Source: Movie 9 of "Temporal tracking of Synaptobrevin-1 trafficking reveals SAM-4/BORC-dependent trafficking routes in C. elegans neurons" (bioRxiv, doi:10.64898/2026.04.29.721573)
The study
The authors hold newly made Synaptobrevin-1 (SNB-1), a synaptic vesicle protein, in the endoplasmic reticulum (ER) of touch receptor neurons using the RUSH system, release it by feeding biotin, and follow it by live imaging to learn which routes it takes to the axon.

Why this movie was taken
It is one of the two-colour movies comparing released SNB-1 with a lysosomal protein at set times after biotin feeding. It shows the major neurite of a PLM mechanosensory neuron in a wild-type, anaesthetised L4 larva, 45 min after biotin feeding began. Green is SNB-1::SBP::eGFP; magenta is CTNS-1::mCherry, a lysosomal cystine transporter; overlap appears white. There is a single merged panel with no printed clock. The two colours were taken one after the other on a spinning-disk microscope, at a stated 3.2 frames per second; playback is 10 frames per second. Scale bar 5 µm.

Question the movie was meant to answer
At this time after release, how do SNB-1 and CTNS-1 carriers move in the neurite, and do they travel together or separately?

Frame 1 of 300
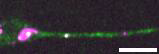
The PLM touch neuron makes its synaptic vesicle proteins in the cell body and sends them along microtubules to distant synapses, with kinesin-3 (UNC-104) the main anterograde motor for their precursors and dynein carrying cargo back. SNB-1, a membrane-anchored v-SNARE, normally passes from ER to Golgi before entering these carriers. Here RUSH holds it in the ER until biotin frees it, so a roughly synchronous cohort can be followed; CTNS-1 marks lysosomes and related carriers. In other work, synaptic vesicle and lysosomal proteins can share a transport carrier, and the movie asks whether they do so here.

At 45 min, SNB-1 already overlaps CTNS-1 in places. A large CTNS-1-rich compartment, probably clustered lysosomes or related organelles, sits in what looks like the cell body near the neurite's base, with strong SNB-1 overlap in only part of it. About 4 µm into the neurite, one compact punctum carries both proteins; farther out, a fainter one is mainly CTNS-1. SNB-1 also fills the neurite in uneven stretches without obvious CTNS-1, which could be crowded small carriers or protein still in axonal ER. One frame cannot show whether the shared punctum moves, or whether its two proteins occupy one membrane or adjacent organelles below the resolution limit.

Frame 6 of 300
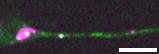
The neurite is moving CTNS-1-bearing carriers both ways, which suits kinesin and dynein working on the same plus-end-out microtubules. The outer punctum travels about 1 µm away from the cell body in roughly 1.6 s. Most of that comes in a quick run of about 1 µm/s over the first two frame intervals, typical of kinesin-driven motion, before it slows. It looks pale in several frames, but its SNB-1 signal above the surrounding neurite is only about a third of its CTNS-1 signal, no more than colour compression can give a CTNS-1-only spot. It is therefore best read as a CTNS-1 carrier crossing SNB-1-filled neurite.

The bright shared punctum creeps the other way by about 0.7 µm. The lysosomal cluster drifts about 0.25 µm in the same direction, leaving roughly 0.4 µm of real retrograde movement, perhaps dynein-driven. SNB-1 and CTNS-1 stay together throughout, favouring one carrier or tethered organelles over chance overlap. The uneven SNB-1 stretches barely shift beyond the drift, consistent with paused carriers or ER-retained protein.

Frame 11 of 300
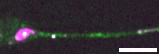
The neurite carries SNB-1 and CTNS-1 together in its bright carrier, now with clearer evidence of co-transport. The bright shared punctum runs about 0.75 µm toward the cell body in roughly 0.6 s (about 1.2 µm/s, plausible for dynein), then slows sharply. During the run its CTNS-1 briefly leads its SNB-1, and the two realign as it slows. Sequential exposure of one moving carrier would produce that split, so this fits one organelle, or two firmly tethered ones, better than chance overlap.

The outer punctum continues about 0.9 µm outward at roughly 0.6 µm/s, probably kinesin-driven. At the end it meets an elongated signal that enters from the distal neurite and extends back toward it. The punctum brightens and pales only on that meeting, so the change is weak evidence for SNB-1 on the punctum itself. The incoming signal is CTNS-1-rich with some SNB-1 above the neurite's own level, and could be a tubular retrograde carrier or several closely spaced ones; contact or fusion is not resolved. The SNB-1 stretches between the puncta remain largely in place.

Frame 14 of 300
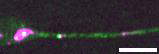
The shared SNB-1/CTNS-1 carrier reverses, switching from retrograde to anterograde transport, probably as kinesin takes over from dynein. It first creeps slightly further toward the cell body, then runs outward about 0.9 µm in roughly 0.6 s (about 1.4 µm/s). CTNS-1 again leads SNB-1 mid-run, but now on the distal side, before they largely realign. A lead that flips with travel direction is what sequential exposure of one carrier predicts, and it argues against a fixed side-by-side arrangement of two organelles. A faint pale punctum just ahead stays put, probably a paused carrier.

Farther out, the CTNS-1 punctum also reverses, within a frame or so of meeting the incoming elongated carrier, and runs more than 2 µm toward the cell body at over 2 µm/s, plausible for dynein. Its track and brightness continue across the turn, so a reversal is simpler than replacement by a new carrier. The elongated SNB-1/CTNS-1 carrier slows behind it. Whether the meeting caused the turn, or was only coincident, cannot be told. SNB-1 patches elsewhere shift little.

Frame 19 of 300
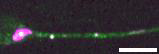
The shared SNB-1/CTNS-1 carrier reverses again: its outward run ends just short of the paused pale punctum, then it travels about 1.2 µm toward the cell body at roughly 1 µm/s, only a little of which is drift. CTNS-1 briefly moves back to the proximal side, again leading in the direction of travel, before the two realign. This supports sequential exposure of one carrier, probably switching between kinesin and dynein.

Farther out, the CTNS-1 punctum keeps running toward the cell body, covering about 3.6 µm at an average of 2.3 µm/s, while the elongated SNB-1/CTNS-1 carrier stays almost stationary behind. The two are therefore separate carriers that met briefly and did not stay joined. The punctum ends compact and nearly white beside a fixed, flickering SNB-1 patch; overlap with that patch explains the change without SNB-1 on the punctum, and contact between them is not resolved.

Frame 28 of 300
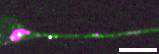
Transport through this stretch of neurite largely stalls, and at one site SNB-1 and CTNS-1 are clearly on different structures. The compact CTNS-1 punctum that had run inward stops beside the SNB-1 patch and stays put for about 2 s. While it waits, SNB-1 sits mostly about 0.5 µm nearer the cell body, with another patch distally. Exposure timing cannot separate the proteins on a stationary carrier, so this punctum is SNB-1-poor, and its near-white look on arrival was probably overlap with the patch.

The bright shared carrier merely pauses, moving little beyond the roughly 0.2 µm drift of the lysosomal cluster, and keeps both proteins together. The previously paused pale punctum disappears from its site as a similar spot appears next to this carrier. It may have run about 1.5 µm retrogradely in 0.6 s, plausible for dynein, but the link is uncertain. The spots remain distinct at the end, with no sign of fusion. The elongated SNB-1/CTNS-1 signal stays parked.

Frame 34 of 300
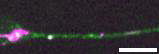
The cell body gains a CTNS-1-rich tubule, or a row of closely spaced carriers, that reaches the lysosomal cluster from the side away from this neurite. It appears as a short spot, then lengthens by about 1 µm in 1.6 s (roughly 0.6 µm/s) until its signal joins the cluster's. That speed suits motor-driven tubule extension, but refocusing could contribute, and meeting is not proof of fusion. Its paler stretches suggest some SNB-1.

In the neurite, the stalled CTNS-1 punctum restarts outward, covering about 0.6 µm, or 0.8 µm relative to the drifting cluster, probably kinesin-driven. The bright SNB-1 patch stays behind, so the two were separate structures that were only neighbours. The punctum carries no SNB-1 that can be told from the neurite around it.

The bright shared carrier stays paused with both proteins together, and the elongated signal remains parked. The pale spot beside the carrier fades from view; dimming, departure or merging cannot be separated.

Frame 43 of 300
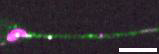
The long SNB-1/CTNS-1 signal that had been parked in the distal stretch now moves outward, probably pulled by kinesin. It advances about 2.2 µm in 2.8 s, creeping at first and then running at nearly 2 µm/s near the end. It stays roughly 2 µm long with both proteins along it, so a single tubular carrier, or tightly linked ones, fits better than an anchored or chance overlap. Its earlier stall was therefore a pause.

At the neurite's base, a short process grows brighter beside the lysosomal cluster. It looks SNB-1-rich at first, then becomes pale and continuous with the cluster, reaching about 1 µm into the neurite. It could be a shared tubule emerging, or a carrier arriving; budding is not seen. On the cluster's opposite side, the CTNS-1 tubule fades away over the same period, by retraction, absorption or loss of focus.

The bright shared carrier and the CTNS-1 punctum stay paused. The latter remains separate from the neighbouring SNB-1 patch.

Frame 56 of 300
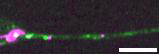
The neurite keeps its carriers switching direction, and several SNB-1 and CTNS-1 signals now separate. The bright shared carrier moves about 0.5 µm outward, turns back, then appears as SNB-1 on the cell-body side and CTNS-1 about 0.5 µm distally. Given the earlier pattern of CTNS-1 leading, this could be one carrier newly running outward between exposures. Real splitting is equally visible here, and only realignment will decide.

At the neurite's base, the process beside the lysosomal cluster becomes SNB-1-rich and a gap opens. It stays put while the cluster edge draws back roughly 0.3 µm, so it may have detached, though a thin unresolved link could remain.

The CTNS-1 punctum runs about 1 µm outward, leaving SNB-1 patches behind, and then probably returns at about 1.4 µm/s; a neighbouring pale spot could be mistaken for it. The long shared carrier leaves distally, while stationary SNB-1 remains. A CTNS-1-rich tubule reappears on the cell body's far side.

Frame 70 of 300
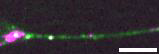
The bright shared carrier settles the question left open last time: SNB-1 and CTNS-1 realign within about 0.6 s. SNB-1 advances roughly 0.85 µm outward and CTNS-1 only about 0.3 µm, as expected if one carrier was caught mid-run by sequential exposures. Lasting splitting is therefore unlikely. Both proteins then stay together as the carrier pauses and creeps about 0.25 µm back toward the cell body, mostly beyond drift.

The CTNS-1-rich punctum travels about 1.5 µm retrogradely in two quick steps of around 1.1–1.3 µm/s, separated by a pause and slight outward slip. This suits intermittent dynein drive with brief opposition by kinesin. It pales while passing SNB-1 patches but ends CTNS-1-biased between two of them, so stable SNB-1 cargo remains unproven.

The SNB-1-rich structure at the neurite's base stays parked, without clear departure or rejoining. Distally, an elongated signal carrying both proteins appears at the end, possibly the departed carrier returning or another arriving.

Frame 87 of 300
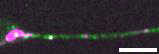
The lysosomal cluster again reaches the SNB-1-rich structure at the neurite's base, so any separation was brief or a thin link persisted. The gap closes within about 2 s, as the cluster edge elongates and the SNB-1-rich structure slips back roughly 0.3 µm and turns pale. CTNS-1 has therefore entered or overlapped it; fusion is not resolved. At the end, a thin CTNS-1-rich process projects about 0.8 µm farther out, perhaps a motor-pulled tubule or a departing carrier; sequential exposure could exaggerate its lack of SNB-1.

The CTNS-1-rich punctum moves about 0.9 µm outward, then reverses about 1.7 µm, reaching roughly 1.7 µm/s, probably as dynein takes over. It pales on reaching a resident SNB-1 patch, then SNB-1 reappears on its cell-body side, again favouring passing overlap.

The elongated shared carrier runs inward about 1.6 µm in 0.9 s and stalls. A bright spot carrying both proteins later appears near its distal end, by compaction or a new arrival. The bright shared carrier stays parked, both proteins together.

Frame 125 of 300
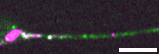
The neurite moves SNB-1 both with and without CTNS-1. The long carrier, CTNS-1-rich but with SNB-1 above the neurite's own level, runs toward the cell body for about 10 µm, probably under dynein. Its front averages about 2.7 µm/s over the first 3 s, then parks for some 6 s before edging up to the bright shared carrier. Meanwhile an SNB-1 spot without CTNS-1 emerges on the distal side of the bright carrier and moves about 1.3 µm outward at roughly 0.5 µm/s before stalling. The bright carrier's own SNB-1 does not clearly drop, so this is more likely a separate SNB-1 carrier slipping past than cargo split off. The CTNS-1 punctum moves stepwise outward about 3.6 µm in 12 s, passing the long carrier without lasting merger and leaving SNB-1 patches behind, as expected of an SNB-1-poor carrier. The bright carrier makes a roughly 0.7 µm inward and outward excursion with both proteins.

At the cell body, an SNB-1-rich spot over the lysosomal cluster shifts about 1 µm to its neurite-side neck, probably sorting outward, although a separate organelle could be sliding across it. The process beyond lengthens about 1.2 µm at only 0.1 µm/s. Both proteins reach its tip before its outer half turns CTNS-1-rich. It has not visibly detached.

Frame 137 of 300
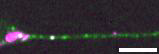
The CTNS-1/SNB-1 process at the neurite's base collapses back to the lysosomal cluster, leaving SNB-1 without obvious CTNS-1 in the stretch it had occupied. Its tip retreats about 1.7 µm in roughly 2.5 s, far faster than its earlier growth, which suggests dynein-driven return or recoil after a pulling motor let go. Just before this, the pale signal distal to the bright shared carrier vanishes and similar signal bridges the carrier and process. The long carrier probably slipped past and ran into the base, so some of the retreat may be its arrival; fusion is not resolved.

The SNB-1-rich spot at the neck moves about 0.5 µm back over the cluster and turns white, so my outward-sorting reading looks wrong: a separate organelle shuttling across the lysosomes now fits as well.

The bright shared carrier stays parked with both proteins, barely moving beyond drift. The distal CTNS-1 punctum also stays put, pale for a while but CTNS-1-biased at the end.

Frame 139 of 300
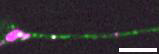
The outer neurite springs back after a brief sideways displacement, probably a twitch of the larva; transport itself changes little. It had been displaced by roughly 0.3 µm in the previous note's frame and returns about 0.4 µm the other way within one frame interval, ending close to its earlier line, while the inner neurite barely moves. This bears on the CTNS-1 punctum. At the start the punctum sat just off the SNB-1-filled neurite, on the side to which the neurite then returned, and now it lies on the neurite and looks paler. CTNS-1 exposed after SNB-1 would produce that offset, agreeing with its repeated lead on moving carriers. The momentary separation exaggerated the punctum's CTNS-1 bias, but its present paleness adds no good evidence for SNB-1 aboard, since it again overlaps neurite SNB-1.

The bright shared carrier keeps both proteins together and edges outward by about 0.15 µm beyond drift, too little to establish a new run. The white spot stays over the lysosomal cluster, and the lobe beside it reaches only slightly outward, with no clear regrowth or departing carrier. The proximal SNB-1 patches stay largely in place.

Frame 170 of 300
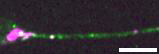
A CTNS-1-rich carrier shuttles past the parked shared carrier. Its pale signal fills the stretch between the neurite's base and that carrier, appears on its distal side about 2 s later, then returns to the base side and disappears within about 3 s. Roughly 1 µm/s or faster would suffice, plausible for kinesin then dynein. It adds CTNS-1 but little or no SNB-1 to the neurite it crosses, so its pale look is mostly overlap with resident SNB-1. That excursion suggests a separate organelle rather than a tethered process, though two carriers could look the same. The shared carrier makes only sub-half-micrometre reversals and keeps both proteins.

The distal CTNS-1 punctum wavers, then moves outward about 2.8 µm in 5 s, near 1 µm/s at its fastest, before stalling. It remains SNB-1-poor in the SNB-1-poor stretch where it ends. An SNB-1 patch midway along creeps outward about 0.7 µm without CTNS-1.

At the neurite's base, the lysosomal cluster now has two prongs. A CTNS-1-rich one extends roughly 0.3 µm to meet an SNB-1 spot that already sat in the neurite, beside a paler lobe. The white spot on the cluster stays put.

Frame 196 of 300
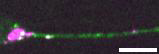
The organelles at the neurite's base sort apart. The CTNS-1-rich prong disappears within about 1.2 s and is back roughly 4 s later, while the lobe beside it, carrying both proteins, holds its place. That lobe then shifts about 1 µm back to the edge of the lysosomal cluster in some 1.2 s, a speed plausible for dynein, leaving the prong behind. My "two prongs" of one cluster were therefore probably independent structures; whether the lobe fuses or only docks is unresolved, and refocusing could account for the prong's absence.

The bright shared carrier, nearly still at first, moves about 0.6 µm toward the cell body in the last 2.8 s. A separate SNB-1 spot first drifts inward about 0.5 µm from the distal side until it touches this carrier, then follows it. At this slow speed exposure timing cannot produce so large a lag, so this is SNB-1 on a neighbouring carrier, perhaps briefly tethered. Midway along, an SNB-1 spot without obvious CTNS-1 creeps outward about 0.5 µm over the same period on a continuous track, another sign of separate SNB-1 carriers. The distal CTNS-1 punctum slips back about 0.4 µm and parks.

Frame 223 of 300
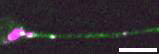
The lobe at the neurite's base, which carries both proteins, leaves the lysosomal cluster again. It moves about 1 µm outward within 1.6 s, probably kinesin-driven, then creeps alongside the CTNS-1-rich prong. Its return intact favours brief docking over full fusion, as does the white spot staying on the cluster. Lobe and prong now form one compact signal with SNB-1 strongest on its outer side, though merger is unresolved.

In the neurite, a faint CTNS-1 carrier without detectable SNB-1 runs outward about 2.5 µm at roughly 1 µm/s, then turns and races back about 3.5 µm in 1.3 s, plausible for kinesin then dynein. The bright shared carrier slips slightly inward, reverses about 0.6 µm outward in 1.3 s, then creeps farther, keeping both proteins. The distal CTNS-1 punctum wavers, pauses, then runs about 1.5 µm toward the cell body at 1.2 µm/s or faster, plausibly under dynein; it stays SNB-1-poor, despite looking pale at the end.

SNB-1 without CTNS-1 also moves. The midway spot creeps a further 0.5 µm outward, and on the cluster's flank an SNB-1 spot moves about 0.7 µm toward the neurite in the last second.

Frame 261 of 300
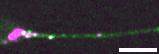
The CTNS-1 punctum makes its longest inward run yet and then meets SNB-1. It covers about 5 µm in 8 s, probably under dynein, slowing from roughly 1.7 µm/s to a near halt and staying SNB-1-poor while almost still. It then reverses about 1.8 µm outward and reaches the midway SNB-1 spot it had passed on the way in. For the last second or so the two coincide as one compact spot with a clearly stronger SNB-1 signal, and no separate SNB-1 spot remains. It may have picked up that SNB-1 by contact, tethering or fusion, or simply parked over it.

At the neurite's base, a slow SNB-1 spot acquires CTNS-1 signal over about 8 s: CTNS-1 first flanks its cell-body side, then overlaps it until both form one compact spot. A CTNS-1 carrier or tubule probably reached it; docking and fusion look alike here. The SNB-1 spot on the cluster's flank travels another micrometre or so to the neurite's base within 2 s, without obvious CTNS-1, then parks.

The bright shared carrier slips about 0.6 µm inward and stalls with both proteins. SNB-1 alone appears on its proximal, then distal side, probably a separate carrier slipping past.

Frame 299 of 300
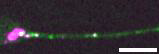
The bright shared carrier ends its long pause and runs back to the neurite's base, probably under dynein. It holds position for about 8 s, covers roughly 1.4 µm in the next 2 s, then slows over a further 0.6 µm with both proteins together. SNB-1 alone occupies its old site. Because SNB-1 had already appeared just distal to that site, a separate carrier left there seems likelier than cargo dropped by this one.

SNB-1 also travels by itself. The spot that had slipped past the bright carrier runs outward about 4 µm in 3 s (roughly 1.3 µm/s, plausible for kinesin) with no CTNS-1, until it reaches the CTNS-1 punctum and is no longer seen separately.

That punctum first creeps outward, then shifts about 1.5 µm inward and reverses, and the SNB-1 it met earlier now moves with it, leaving none behind. Its SNB-1 signal rises again by the end, so the two proteins are now cargo of one carrier or of tethered ones, perhaps with SNB-1 added by the arriving spot.

At the base, CTNS-1 extends about 0.8 µm past the SNB-1 spot for several seconds, then withdraws, leaving SNB-1 largely alone; docking or sliding past fits better than complete fusion. At 45 min SNB-1 thus moves both with CTNS-1 and apart from it.

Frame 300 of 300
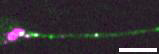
The distal punctum continues the outward move it had just begun, advancing about 0.2 µm in the single 0.3 s interval while the lysosomal cluster stays put. That is roughly 0.7 µm/s, within the range of its earlier outward runs and plausible for kinesin, though one small step cannot distinguish the start of a run from another waver. SNB-1 and CTNS-1 move with it as one compact, nearly white spot, brighter than the SNB-1 in the neurite around it. This modestly supports the last note's view that the punctum carries SNB-1 rather than merely crossing resident SNB-1.

Elsewhere the system is essentially unchanged. The SNB-1 spot without obvious CTNS-1 stays parked nearer the cell body, and the two-protein signals at the neurite's base hold their places beyond slight changes in shape. So the movie ends with shared carriers and SNB-1-only signal coexisting in the same neurite.

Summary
PLM moves newly released SNB-1 along its proximal neurite in several kinds of carrier, probably by kinesin and dynein. During the first 6 s, a bright carrier with SNB-1 and CTNS-1 in similar strength reverses repeatedly at about 1 µm/s. It then largely parks from about 8 s, with short excursions, before running about 2 µm back to the neurite's base from 89 s. A long CTNS-1-rich carrier with some SNB-1 travels about 10 µm inward between 28 and 39 s, most of it in the first 3–4 s at about 2.7 µm/s, and probably reaches the base by 42 s. A distal CTNS-1 punctum shuttles several micrometres both ways, including a 5 µm inward run between about 69 and 77 s. It stays SNB-1-poor until about 80 s, when it meets an SNB-1 spot; SNB-1 then moves with it to the end. SNB-1 spots without CTNS-1 also move: one about 1.3 µm outward near 28–31 s, one about 4 µm outward near 84–87 s. At the base, two-protein lobes repeatedly meet and leave the lysosomal cluster, without resolved fusion. Much of the remaining SNB-1 stays put or creeps, as paused carriers or protein still in axonal ER. The movie shows no clear net export.

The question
Both happen. SNB-1 and CTNS-1 travel together on some carriers, and these move both ways with pauses and reversals. The bright carrier is the best evidence: its proteins realign after runs (frames 6–19, 56–70) and move together in its final run (frames 286–299). The long carrier also holds both, with CTNS-1 stronger (frames 34–43, 92–122). SNB-1 also moves apart from CTNS-1: frames 91–99 at about 0.5 µm/s and frames 270–279 at about 1.3 µm/s, both outward, with no matching CTNS-1. CTNS-1 moves without detectable SNB-1 in the distal punctum until about frame 254, and in faint carriers that go out and come back (frames 144–160, 202–215). In other work on this neuron at steady state, most moving CTNS-1 compartments carry a synaptic vesicle protein, move mainly retrogradely and stay near the cell body, while most synaptic vesicle protein carriers lack lysosomal proteins (PMC11081264). Sequential exposure, colour compression and limited resolution prevent firm proportions or proof of one membrane, and this is one neuron.

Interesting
1. Carriers may share a stopping site. The bright carrier parks in nearly one place (frames 28, 87, 170), SNB-1-only spots stall beside it (frames 165–200, 255–268), and one occupies the site once it leaves (frame 300). This could be a microtubule end or a tether; confidence is low to moderate. Kymographs from many neurons with microtubule-end markers would test it.

2. A CTNS-1 carrier seems to gain SNB-1 in the neurite, away from the cell body. The distal punctum passes an SNB-1 spot inward without effect (frames 229–232), returns to it (frames 254–258), and the two then reverse together (frames 277–300). A second SNB-1 spot reaches it near frame 280. Confidence is fairly high that they move together, low for fusion. It could be fusion, tethering or chance pairing; simultaneous two-colour imaging and loss of endosomal fusion factors would help.

3. Two-protein lobes appear to dock at the cluster and leave intact (frames 196–223), perhaps exchanging cargo briefly. Confidence is moderate for contact and low for exchange. Simultaneous two-colour imaging, photoconverted CTNS-1 and loss of lysosomal tethering or fusion factors would distinguish contact from exchange.

